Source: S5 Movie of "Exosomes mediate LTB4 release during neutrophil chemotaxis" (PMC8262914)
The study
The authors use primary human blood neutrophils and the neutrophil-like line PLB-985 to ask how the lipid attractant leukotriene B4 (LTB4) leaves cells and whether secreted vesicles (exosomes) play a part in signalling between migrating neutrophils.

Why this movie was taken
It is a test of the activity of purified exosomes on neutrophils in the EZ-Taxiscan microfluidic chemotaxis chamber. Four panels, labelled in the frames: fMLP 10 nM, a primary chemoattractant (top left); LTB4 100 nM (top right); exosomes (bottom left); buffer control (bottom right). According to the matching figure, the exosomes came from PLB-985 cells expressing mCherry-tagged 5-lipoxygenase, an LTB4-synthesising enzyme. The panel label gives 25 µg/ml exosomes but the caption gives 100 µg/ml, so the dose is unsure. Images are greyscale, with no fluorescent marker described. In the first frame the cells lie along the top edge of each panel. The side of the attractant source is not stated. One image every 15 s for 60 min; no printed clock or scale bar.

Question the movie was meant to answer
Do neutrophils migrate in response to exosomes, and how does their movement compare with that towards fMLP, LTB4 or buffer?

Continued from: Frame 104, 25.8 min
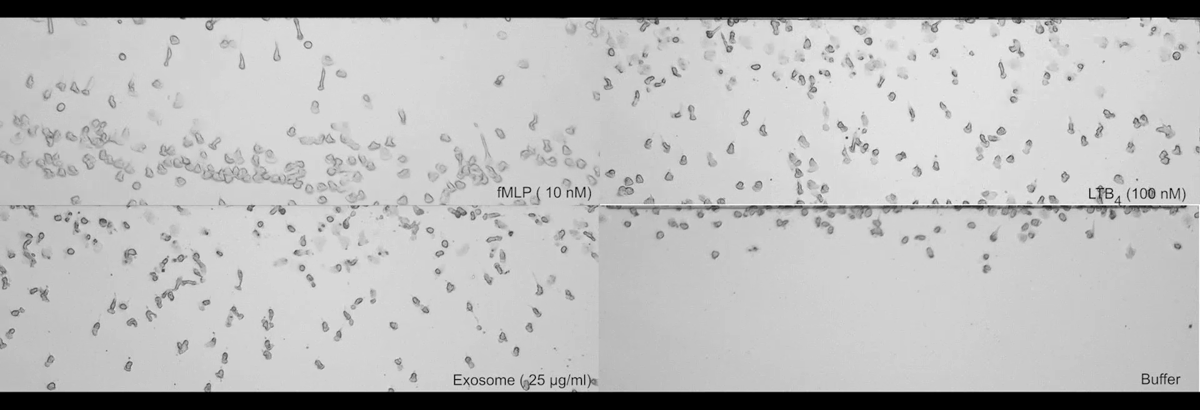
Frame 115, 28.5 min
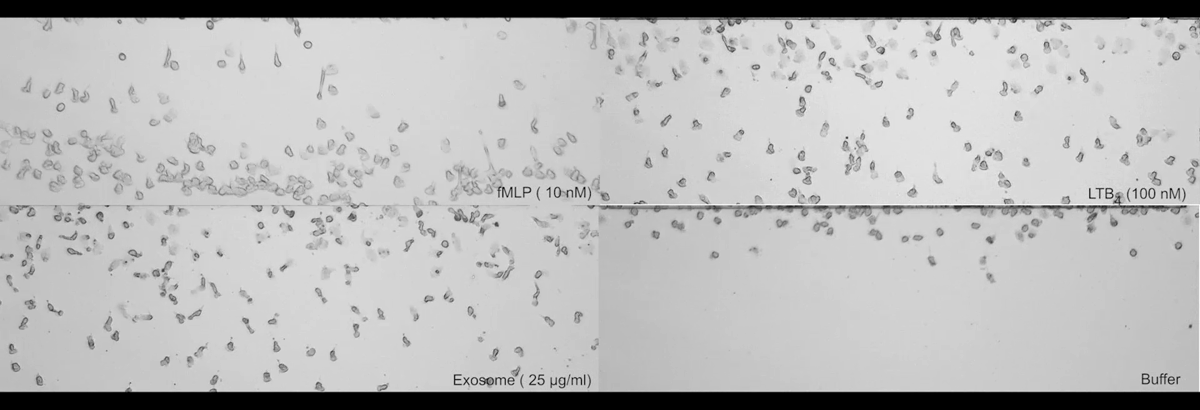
The exosome-exposed neutrophils dissolve their multicellular string almost as soon as they made it, so it was a passing contact rather than a lasting stream. Within about a minute the bent chain splits into short groups. One elongated pair travels forward joined end to end, then parts. Firm adhesion is therefore unlikely, although briefly released LTB4 or converging paths could still gather cells. Elsewhere in the chamber several cells now curl into an arc, as if turning towards one another, perhaps around a local signal.

Free exosome-exposed cells with broad fronts and thin tails gain about one and a half to two cell lengths, mostly forward, while at least two round cells stay fixed. The leaders' continued straight travel, clear of the crowd, agrees with guidance.

The fMLP front row gains about one cell length, still touching. Several teardrop cells far behind it barely move, probably held by their rears. LTB4 cells keep reaching the far border. In buffer, one foremost cell edges forward by at most a cell length while most hold their places.

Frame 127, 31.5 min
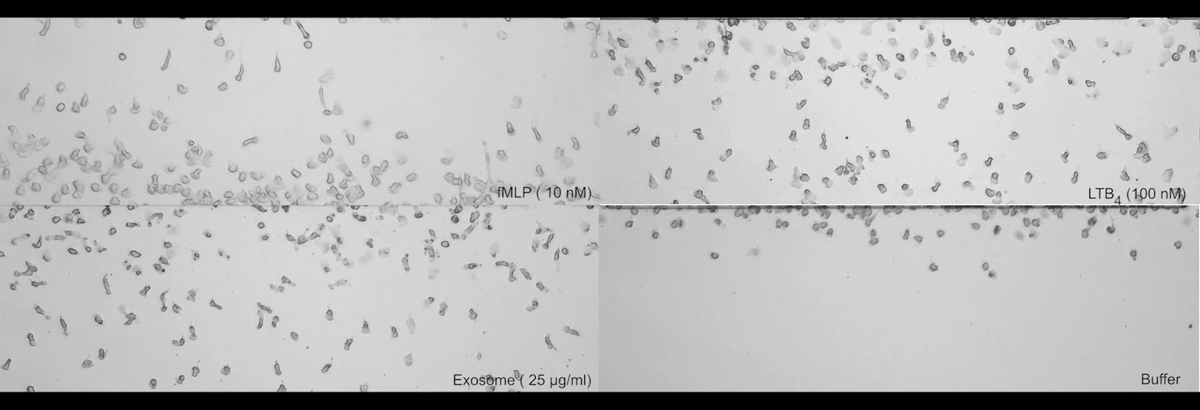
The exosome-exposed neutrophils are now steering less uniformly. Two leaders with trailing threads still gain about one and a half to two cell lengths, straight ahead. Near them, an elongated cell at the same depth drifts sideways, bends into a hook and ends up slightly nearer the start. Another stretches across the channel, rounds up, then spreads pale without advancing. At least four cells farther back hold their positions throughout. These cells can still reshape their actin, but their polarity is not reliably aligned, which tempers the case for guidance; a shallow or fading gradient would also fit.

The fMLP row gains only about one cell length over three minutes, roughly half its earlier pace, as its front meets the far border and splits into smaller groups. Receptor desensitisation, a flattening gradient or crowding there could slow it. Exosome leaders also seem slower than before, although losing the fastest cells over the border would contribute.

LTB4 cells still form and loosen mid-channel groups. Buffer cells essentially hold their places.

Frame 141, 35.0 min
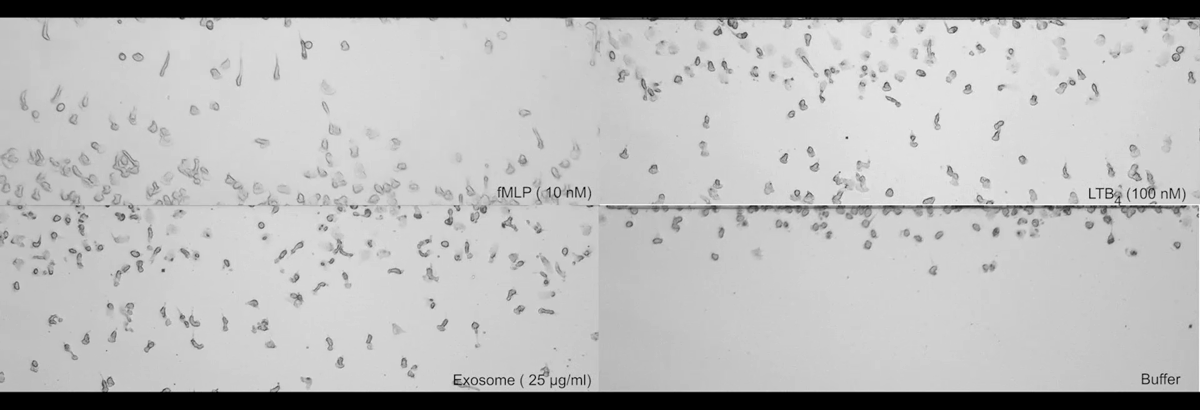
The exosome-exposed neutrophils keep crawling but steer less well, so net advance slows. Cells near the front gain about one to two cell lengths in 3.5 minutes, where the leaders recently made one and a half in little over two. Moving cells still cover about half a cell length per minute, only slightly less than before, yet about one step in six now points back towards the start. Actin-driven protrusion therefore continues, and it is mainly alignment that has weakened. An elongated pair travels obliquely nearly end to end, another cell turns sideways and stops progressing, and neighbours elsewhere gather into small clumps. Local LTB4 release or vesicle cues could cause this clumping, as could chance encounters. A fading gradient, receptor desensitisation or loss of the best-steering cells over the border could each explain the change. A round cell stays exactly in place.

Towards fMLP, the border crowd thins as cells leave, and one group tightens into a rosette that gains about one cell length, again suggesting temporary contact. Teardrop cells behind remain held by stretched rears. Towards LTB4, mid-channel empties while a trailing crowd barely advances, so responsiveness is uneven there as well. Buffer cells mostly hold their places, the foremost slipping back by about half a length.

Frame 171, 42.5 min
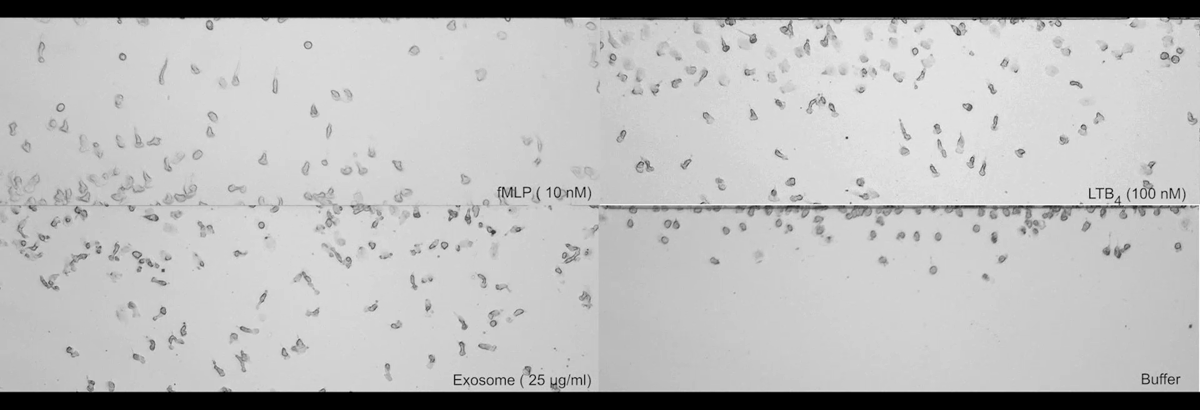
The exosome-exposed neutrophils stay motile but convert less of that motility into forward travel. Near the front, gains over 7.5 minutes range from about one to four cell lengths: a thread-trailing cell makes only about one and a half in roughly six minutes, and an elongated cell crawls about two lengths sideways with almost no advance, so its motor works but its polarity is misaligned. About one step in five now points back towards the start. Others still move forward, so any directional cue is probably weakened or fading rather than absent; desensitisation is an alternative. Cells again meet end to end, but one round cell never moves, showing that responsiveness remains uneven.

Towards fMLP, the rosette breaks into separate cells within minutes, while a neighbouring clump stays together and gains about one length. Contacts thus vary in stability, and stretched cells far behind remain nearly fixed.

Towards LTB4, tailed, forward-pointing cells now repopulate mid-channel, so the emptying I described was temporary: some trailing cells can still polarise and follow, though many linger. Most buffer cells reshape with little advance, but a few gain one to two lengths while one of the foremost slips back and sideways, so unstimulated cells do move, without a common heading.

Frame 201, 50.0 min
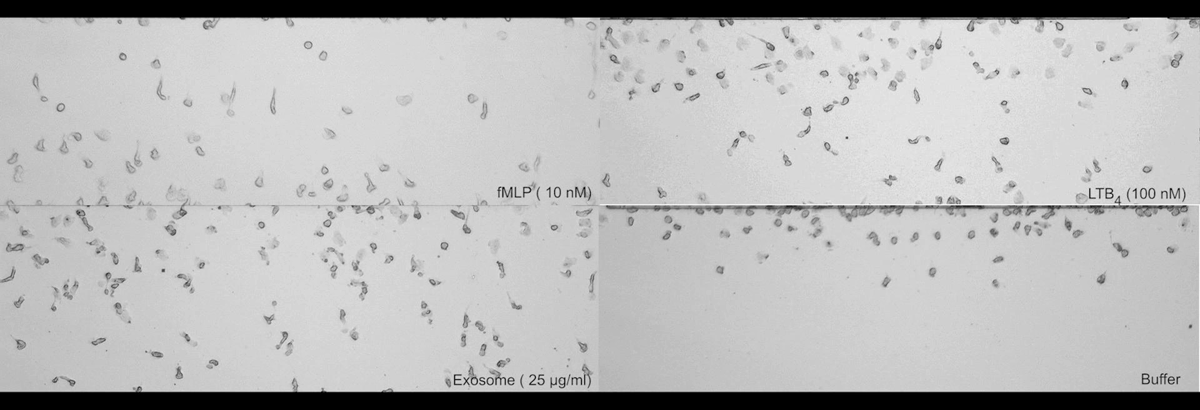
The exosome-exposed neutrophils keep migrating forward slowly, so their cue or activated state is weak rather than lost. An oblique chain breaks up, and its cells regroup into small knots only about two cell lengths further on after 7.5 minutes. Cells nearer the far border gain about two lengths in five minutes, under half their best pace. They still curl, trail threads and turn, while one pale, flattened cell stays put throughout. It is probably well spread and adherent without a stable front.

Towards fMLP, the border crowd thins as cells leave faster than they are replaced. I called the stretched cells behind nearly fixed, but several now creep forward one or two lengths with their tails still drawn out, so slow rear release fits better than a permanent hold. Towards LTB4, tailed cells leave the trailing crowd and cross mid-channel, though many linger.

Buffer cells mostly hold position, but one leaves a small clump and gains about two lengths, and another gains over one. This slow unstimulated drift could contribute to late exosome movement.

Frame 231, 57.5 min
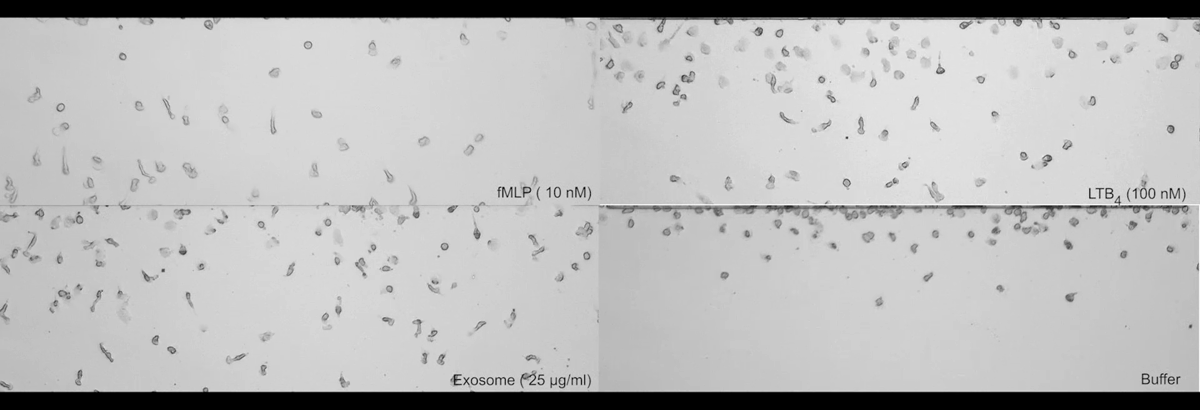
The exosome-exposed neutrophils remain motile near the end of the hour, but many are limited by rear release or unstable polarity. Near the start, one cell is drawn about one cell length back along its thin tail, then stretches the tail and advances past its earlier position. The rear attachment evidently holds, so protrusion and elastic or myosin-driven recoil are probably competing. In mid-channel, an elongated cell curls around a neighbour that stays put. That could reflect a local cue or adhesion. Two round cells never move, while a long-tailed cell farther ahead gains about three lengths.

Steering now also falters towards LTB4: mid-channel cells crawl about as fast as before, but roughly one step in seven heads back and others turn sideways, not far from the one in five with exosomes. The fMLP stragglers are slower but still point mainly forward. Losing direction is therefore not peculiar to exosomes; weakening LTB4 gradients or desensitised BLT1 are possible causes. In buffer, two leaders gain nearly two lengths, one drifting farther sideways, while two other cells return towards the start, so unstimulated motility looks undirected.

Overall, exosomes move far more cells across the channel than buffer does, though less uniformly than fMLP. Their early parallel advance indicates guidance that later weakens, and this movie cannot identify the active component.

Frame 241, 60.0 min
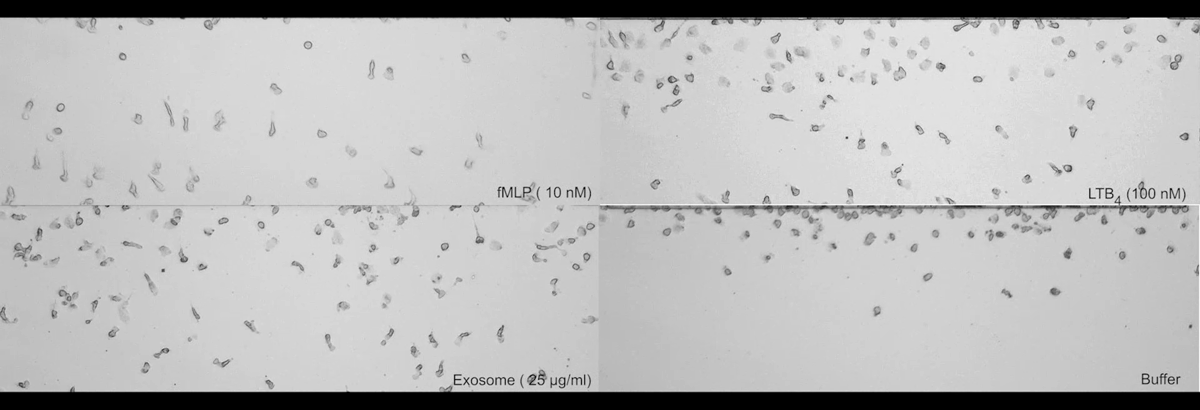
The neutrophils end the hour sorted by how well they turn motility into directed travel. In buffer, one leader drifts nearly two cell lengths sideways and slightly back towards the start, another gains about one length, and a third stays put. Added to the earlier sideways and backward drift, this makes slow unstimulated movement look largely random.

Exosome-exposed cells near the far border still gain roughly one length or slightly more, so a weak cue or persistent activated state probably remains. The cell tethered near the start advances a little but keeps its thin, stretched tail, consistent with slow rear release.

Towards LTB4, a few separated cells gain one to two lengths while most hardly advance, and a brief chain near the border rearranges and parts, again favouring reversible contact. Several fMLP stragglers gain one to two lengths, yet three round cells stay fixed. I used such cells as evidence that exosome responsiveness is uneven, but they occur with fMLP too, so unresponsive or trapped cells are not exosome-specific. Guidance by exosomes is well supported by the first half-hour's travel, but by now their steering is too loose to separate from chemokinesis.

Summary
Neutrophils crawl by building an actin-rich front and contracting a myosin-driven rear; from other work, fMLP and LTB4 steer this through Gi-coupled receptors. Cells began gathered at one edge in all four chambers (0 min), opposite the attractant in this type of chamber [PMC5374612], though LTB4 and exosome populations already reached about two cell lengths further in.

By 6 min, fMLP cells had emerged as a crowded band and LTB4 cells as dispersed scouts. The band advanced together and loosened; its free leaders crossed the far border from about 22 min and the main row met it around 28–31 min. LTB4 scouts reached it by about 20 min, while a trailing crowd lingered to the end.

Exosome-exposed cells advanced modestly at first. From about 14 min their leaders approached fMLP pace, at 21.5 min separated cells moved forward in parallel, and the first crossed the border at about 22.5 min. From about 30 min cells went on crawling only slightly more slowly, but their headings spread: mid-channel steps back towards the start rose from about 3% to 20%. LTB4 cells lost direction too, later and less; fMLP cells slowed but stayed better aligned.

Buffer cells mostly stayed near the start, but a few drifted slowly inward from the first minutes, and some turned back later.

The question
Largely answered. Neutrophils clearly move in response to the exosome preparation: by 19.8 and 31.5 min they spread across the channel, while buffer cells remain near the start. Their advance is later and less uniform than towards fMLP, which drives a cohesive band (12.2 min), and more variable in heading than towards LTB4, whose scouts cross first (19.8 min). The best leaders nevertheless match or exceed fMLP speed.

Between 10 and 26 min, moving exosome cells in mid-channel rarely headed back and swung forward again after sideways turns. Unguided cells of similar speed and persistence leaving one edge should turn back far more often, so chemotaxis is the better explanation, though a uniform-exosome control is missing. After 30 min steering is too loose to decide. Unequal starting positions and the uncertain dose limit quantitative comparison. This movie cannot show which cargo is active, but in companion movies a BLT1 antagonist almost abolished the advance towards exosomes, and exosomes from cells treated with the leukotriene-synthesis inhibitor MK886 drew few cells. Both point to LTB4.

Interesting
1. fMLP cells travel as a touching band, whereas LTB4 and exosome-exposed cells disperse (12.2, 19.8 min). LTB4 relay, adhesion or synchronous release could cause this. The difference is clear, its cause uncertain. Test with BLT1 antagonist, 5-lipoxygenase inhibitor or β2-integrin blockade, measuring neighbour spacing.

2. Exosome and LTB4 cells lose direction while keeping most of their speed; fMLP cells lose speed but stay better aligned. Gradients in this chamber are reported to be stable [PMC5374612], so BLT1 desensitisation, LTB4 breakdown or loss of the best-steering cells over the border may contribute. The pattern is measured, its cause unknown. Test by renewing the attractant at 30 min or adding fresh cells late.

3. Chains and clumps form and dissolve within minutes towards LTB4 (15–23 min) and exosomes (26–28.5 min), suggesting reversible contact. Local LTB4 or vesicle release could gather cells, as could converging paths. Compare encounter rates with simulated independent tracks, with and without BLT1 blockade, and image labelled vesicles.

4. Some cells keep long tails and advance slowly, and one exosome-exposed cell slid back along its tail before advancing (57.5 min). Slow rear release may limit travel; in other work, disturbed RhoA–ROCK–myosin II control at the rear leaves neutrophils elongated and slow [PMC9630475]. Test by lowering substrate adhesiveness or inhibiting ROCK while imaging integrins and myosin II.

